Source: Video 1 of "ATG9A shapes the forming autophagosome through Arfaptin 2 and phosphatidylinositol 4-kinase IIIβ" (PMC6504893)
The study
The authors study how ATG9A, a multispanning membrane protein carried on mobile vesicles and essential for autophagy, contributes to autophagosome formation in human HEK293 cells deprived of amino acids. They isolate ATG9A-positive membranes, identify their proteins, and test candidates by depletion and imaging. One candidate is ARFIP2 (Arfaptin 2), a BAR-domain protein known from the trans-Golgi network.

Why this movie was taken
To follow three proteins together in live cells. HEK293 cells stably express GFP-ATG13 (a subunit of the ULK1/2 complex, marking early autophagosome formation sites) and mRFP-ATG9A, and are transiently transfected with iRFP-ARFIP2, so expression may vary between cells. GFP is shown green and mRFP red; iRFP is presumably the blue channel (the colours are not stated). Cells are in Earle's saline (amino acid starvation) at 37°C. Single merged panel, Airyscan confocal, 1 frame per 3 s, about 2 min according to the legend (this file has 34 frames). No clock is printed; the scale bar length is not stated for the movie.

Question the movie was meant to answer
Where are ARFIP2, ATG9A and ATG13 relative to one another during starvation, and how does this change over time?

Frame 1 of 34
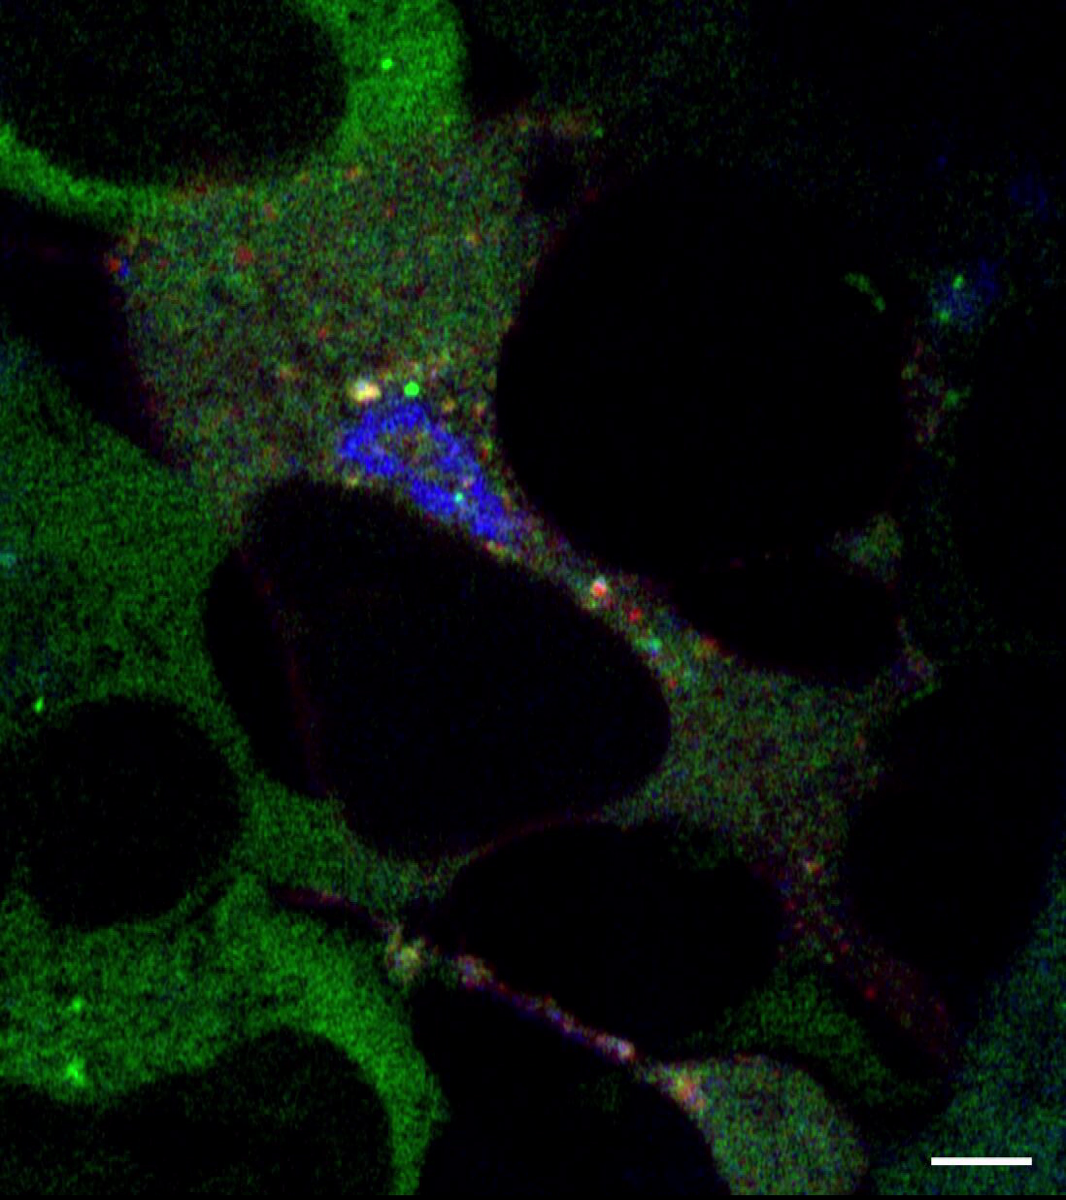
These HEK293 cells are deprived of amino acids, and the central cell already seems to have started autophagy. When nutrients fall, mTORC1 inhibition is lost from the ULK complex, whose ATG13 subunit gathers from the cytosol into puncta on or near the ER, where a phagophore can form. ATG9A, a lipid scramblase, cycles through the Golgi, endosomes and small vesicles, which are known to visit these sites briefly. ARFIP2's curved BAR domain binds membranes, and small GTPases recruit it to the trans-Golgi, so it could travel on ATG9A vesicles or shape them. The movie asks whether ARFIP2 arrives with ATG9A at ATG13 sites or stays at the Golgi.

Here ARFIP2 is concentrated in a juxtanuclear compartment, probably the trans-Golgi, squeezed between dark, probably nuclear, profiles. A compact, round ATG13 punctum lies at its edge with little ATG9A or ARFIP2 signal, and a smaller one overlaps the compartment. ATG9A is scattered in fine puncta through the cytoplasm. A larger body beside the bright ATG13 punctum carries all three signals; it could be a shared membrane cluster or an autofluorescent lysosome. Neighbours also show ATG13 puncta but little ARFIP2, as expected from transient transfection. One frame cannot separate recruitment from chance proximity.

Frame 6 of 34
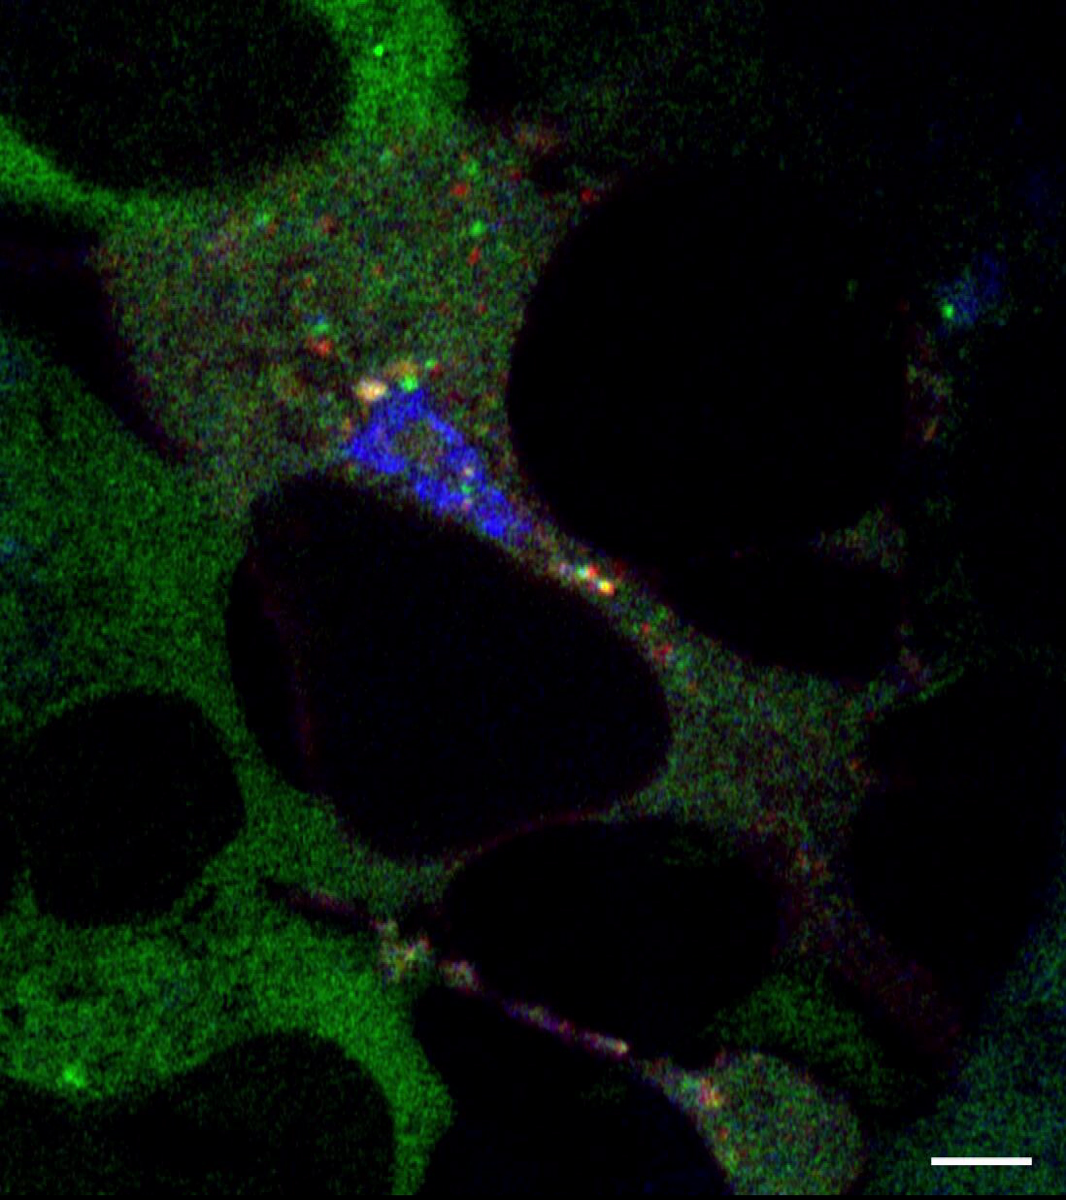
The ATG13 site at the Golgi edge holds its place for the whole 15 s while small ATG9A carriers turn over around it, so assembly here looks like a stable platform amid mobile membrane traffic. The punctum spreads slightly by the end, but its total ATG13 signal does not fall, so the site is neither growing nor breaking up yet. Small ATG9A-containing structures lie against it, most clearly midway, and rearrange between frames. That fits brief vesicle visits, though crowding near the Golgi could also produce it.

Most ARFIP2 stays in the juxtanuclear compartment, with no clear carrier leaving it for the ATG13 site, but a little lies outside. A second body in the narrow cytoplasmic neck between the nuclei carries all three signals, and ARFIP2 lies with or beside small ATG9A puncta near the upper left cell edge in the first frames. The smaller ATG13 spot overlapping the ARFIP2 compartment loses about a third of its signal in the last two frames, through partial disassembly or drift out of focus. The triple-positive body remains beside the main punctum, so it is not a passing vesicle.

Elsewhere, ATG9A puncta often change position within 3 s, probably by microtubule transport. Some pair with a neighbouring ATG13-channel spot; if channels were captured sequentially, one moving object could look like two.

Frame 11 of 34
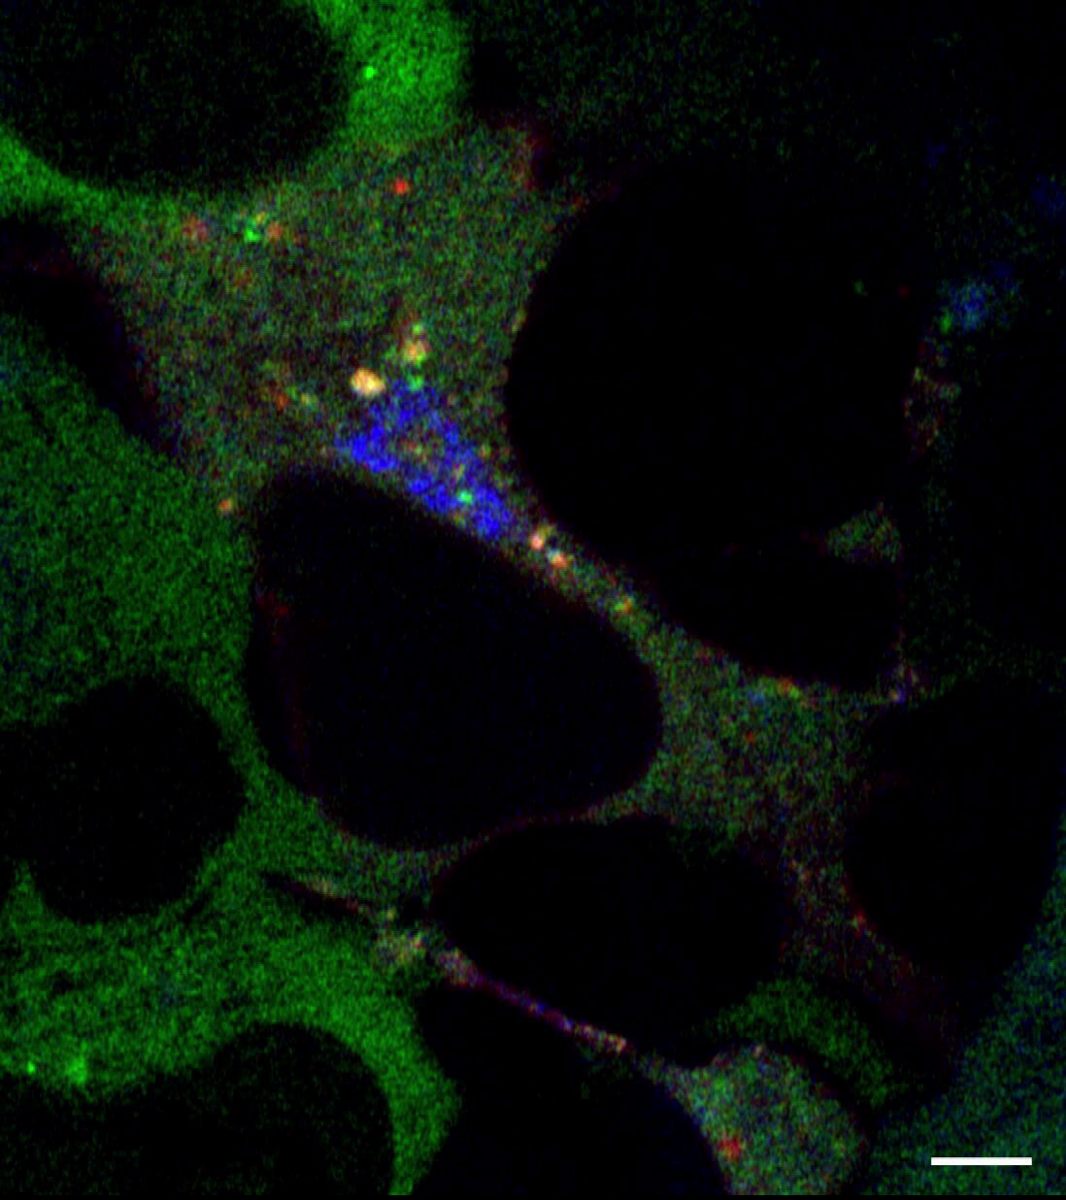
The Golgi-edge ATG13 site persists but loses about a third to a half of its signal, while the ATG9A/ATG13-containing material just beyond it gathers into a more distinct cluster. The ATG13 loss comes within one 3 s step and then levels off, suggesting partial disassembly or movement out of focus; membrane could be passing between the two structures, but no transfer is resolved. The adjoining triple-positive body brightens, mainly in ATG9A and ATG13, through accumulation or refocusing.

ARFIP2 also travels, in both directions. A small ATG9A object near the Golgi moves away for about 9 s with ATG13 just ahead of it and ARFIP2 further ahead, until it stalls. The three positions, taken in that order frame after frame, trace nearly one continuous path, as expected if one motor-driven carrier bore all three and the channels were captured in turn. Meanwhile two bodies carrying all three signals move along the narrow neck between the nuclei toward the ARFIP2 compartment's tip, so mixed membranes probably return to the Golgi region as well as leave it. An autofluorescent endosome remains possible for either.

The smaller ATG13 spot overlapping the ARFIP2 compartment is clearly present throughout, so its earlier fading was probably a focus change rather than disassembly.

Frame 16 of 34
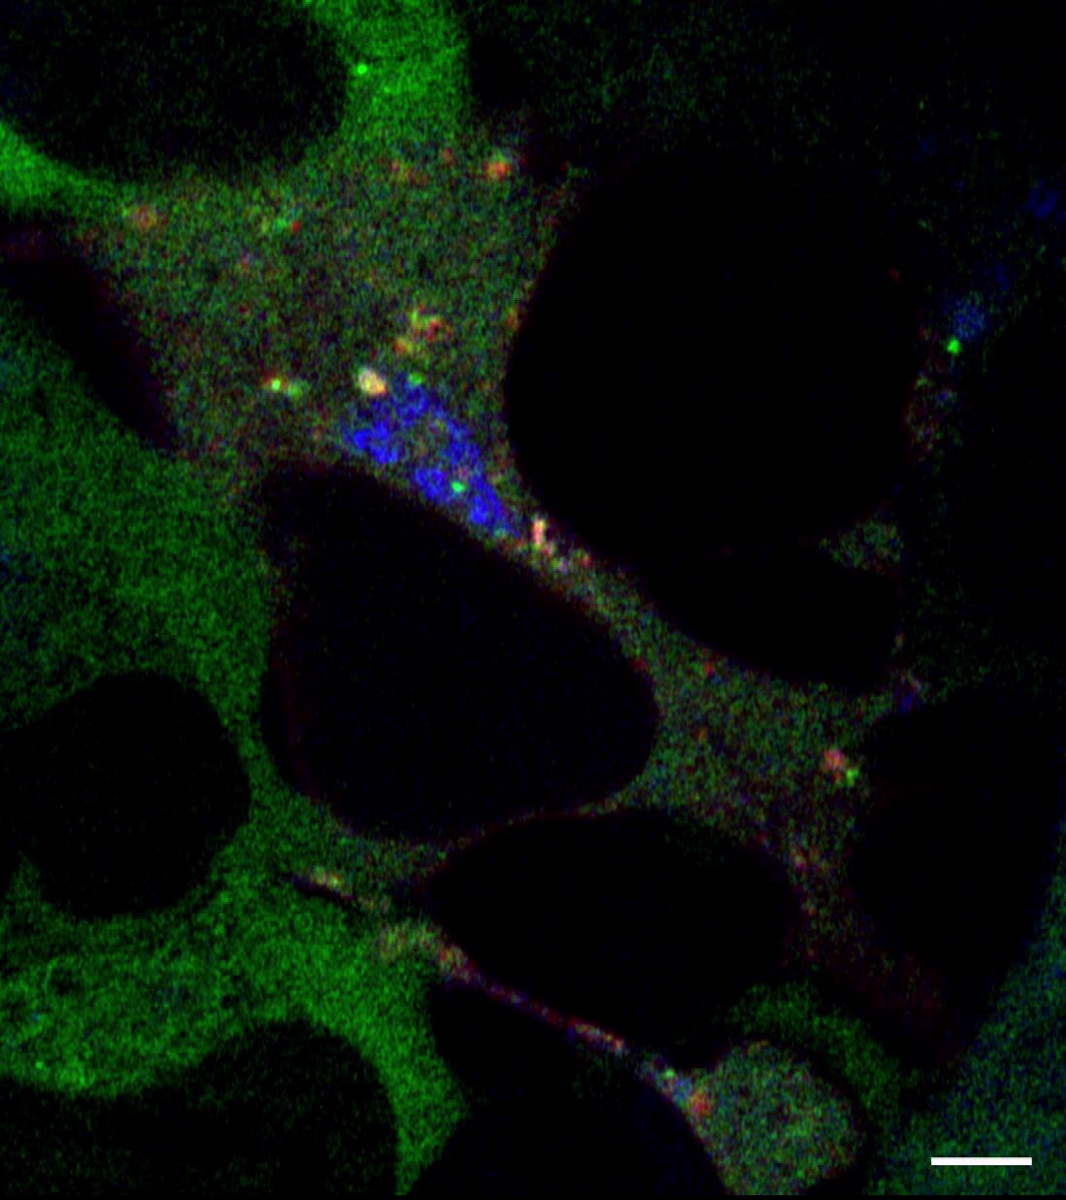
An ATG9A membrane carrying ARFIP2 now meets an ATG13 site far from the Golgi, and the contact lasts. In the cytoplasm on the far side of the nuclei, a bright ATG13 spot is already present when an ATG9A body with ARFIP2, and some weaker ATG13 of its own, moves outward toward it. The ATG13 spot barely moves while the body approaches, so these are two structures and the narrowing gap is not a delay between channels. The body stops beside the spot and stays there for about 9 s so far, with ARFIP2 on or next to ATG9A in every frame and facing the ATG13 spot in most. This suggests a vesicle or vesicle cluster docked at an assembly site; it does not show membrane being delivered. Near the upper cell edge, an ATG9A cluster also carries ATG13 and ARFIP2 signals, as a shared carrier would, though overlap remains possible.

At the Golgi, the main ATG13 site persists, still faint, beside the steady triple-positive body. The ATG9A/ATG13 cluster beyond it loosens into shifting fragments, so its earlier gathering was transient. ARFIP2 remains mostly juxtanuclear; at that compartment's far tip, the two mixed bodies that came along the neck draw together into a short rod, by clustering or possibly fusion.

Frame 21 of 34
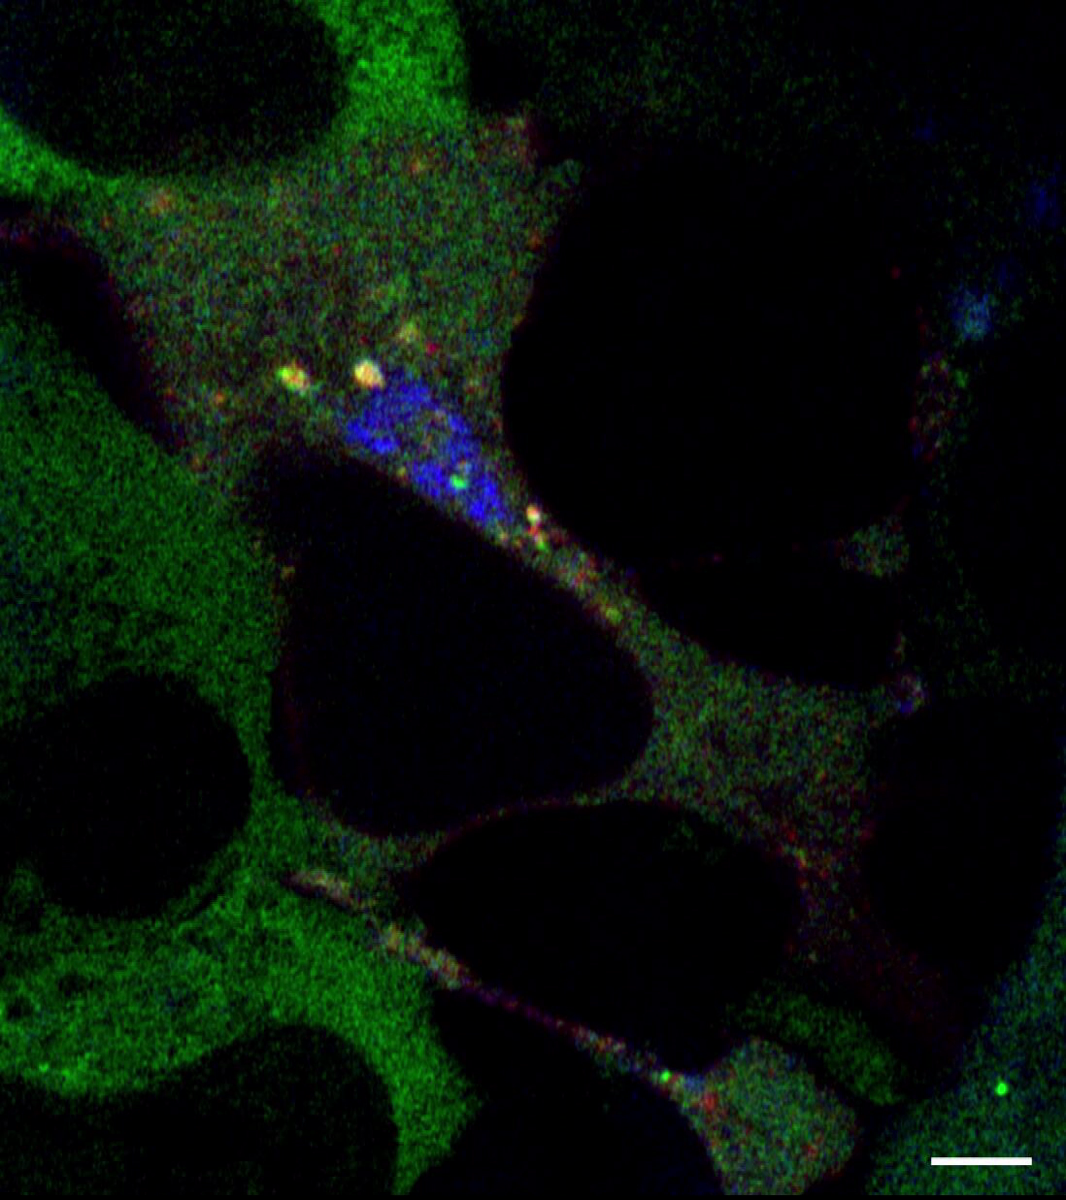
The starving cell now keeps ATG9A and ATG13 together on a few longer-lived structures, and one pair moves as a unit. The ATG9A/ARFIP2 body and the ATG13 spot on the far side of the nuclei stay together for one more frame, about 12 s of contact in all, then jump toward the Golgi in about 3 s, as expected for microtubule transport. The bright ATG13 spot leaves its old position and reappears just behind ATG9A, with weaker ARFIP2, and the pair can no longer be followed with confidence after frame 19. So the site was not fixed in place; an ATG13 assembly tethered to an ATG9A membrane fits better than a vesicle visiting an anchored platform.

To the side of the ARFIP2 compartment, an ATG9A/ATG13 structure gains signal at frame 17, persists, and becomes rounder and more overlapping. The two signals swap order midway, so rotation or a channel delay could explain part of this. The main ATG13 site at the Golgi edge is no longer distinguishable, and the cluster beyond it shrinks to a small dim spot, through disassembly or focus loss. By contrast, the ATG13 spot overlapping the ARFIP2 compartment is gaining signal, to well over its starting level, so ATG13 is probably still accumulating there.

ARFIP2 remains mostly juxtanuclear but persists in the triple-positive body. The mixed rod at the compartment's tip separates into puncta again, arguing against stable fusion.

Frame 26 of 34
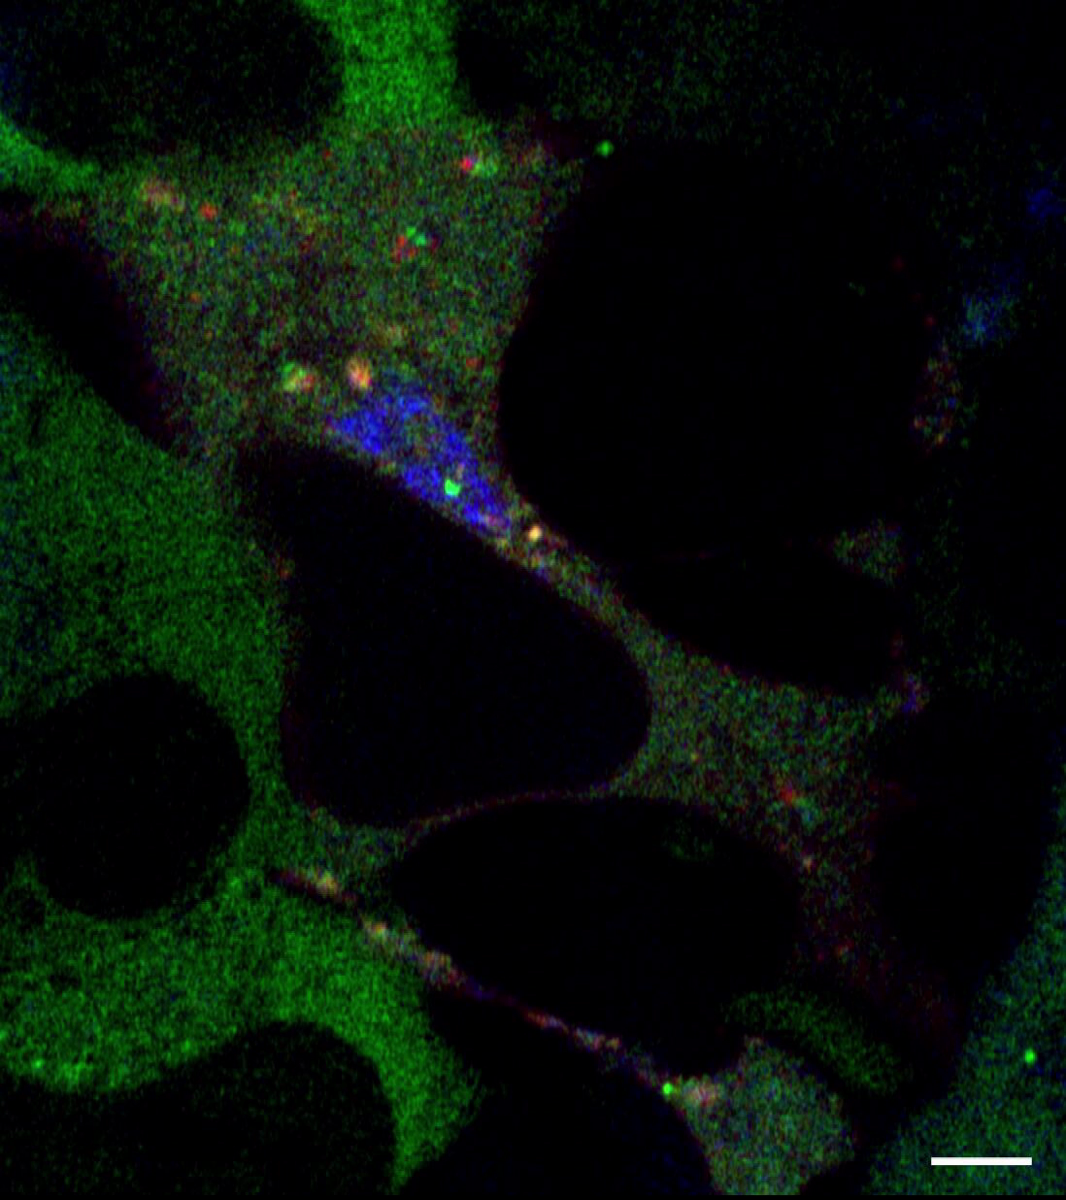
Mixed carriers appear to keep leaving the Golgi region, and ARFIP2 probably travels on at least one. The small ATG9A/ATG13 spot beyond the main site briefly brightens, so it had not simply disassembled. Over the last 9 s or so, a mixed structure moves steadily outward from there, probably along a microtubule. ATG13, with some ARFIP2, lies ahead of ATG9A, repeating the earlier carrier's pattern. A single carrier captured channel by channel would look like this, though tethered vesicles would too.

Beside the Golgi, the ATG9A/ATG13 pair swaps order twice, then loosens and dims, so its earlier compaction did not last. Near the upper edge, a separated pair also reverses order within 3 s, so side-by-side signals are weak evidence for docking.

By contrast, the ATG13 spot within the ARFIP2 compartment stays in place and becomes brighter, with little ATG9A. It could be an assembly site close to the Golgi, but overlap does not prove that ARFIP2 is recruited to it.

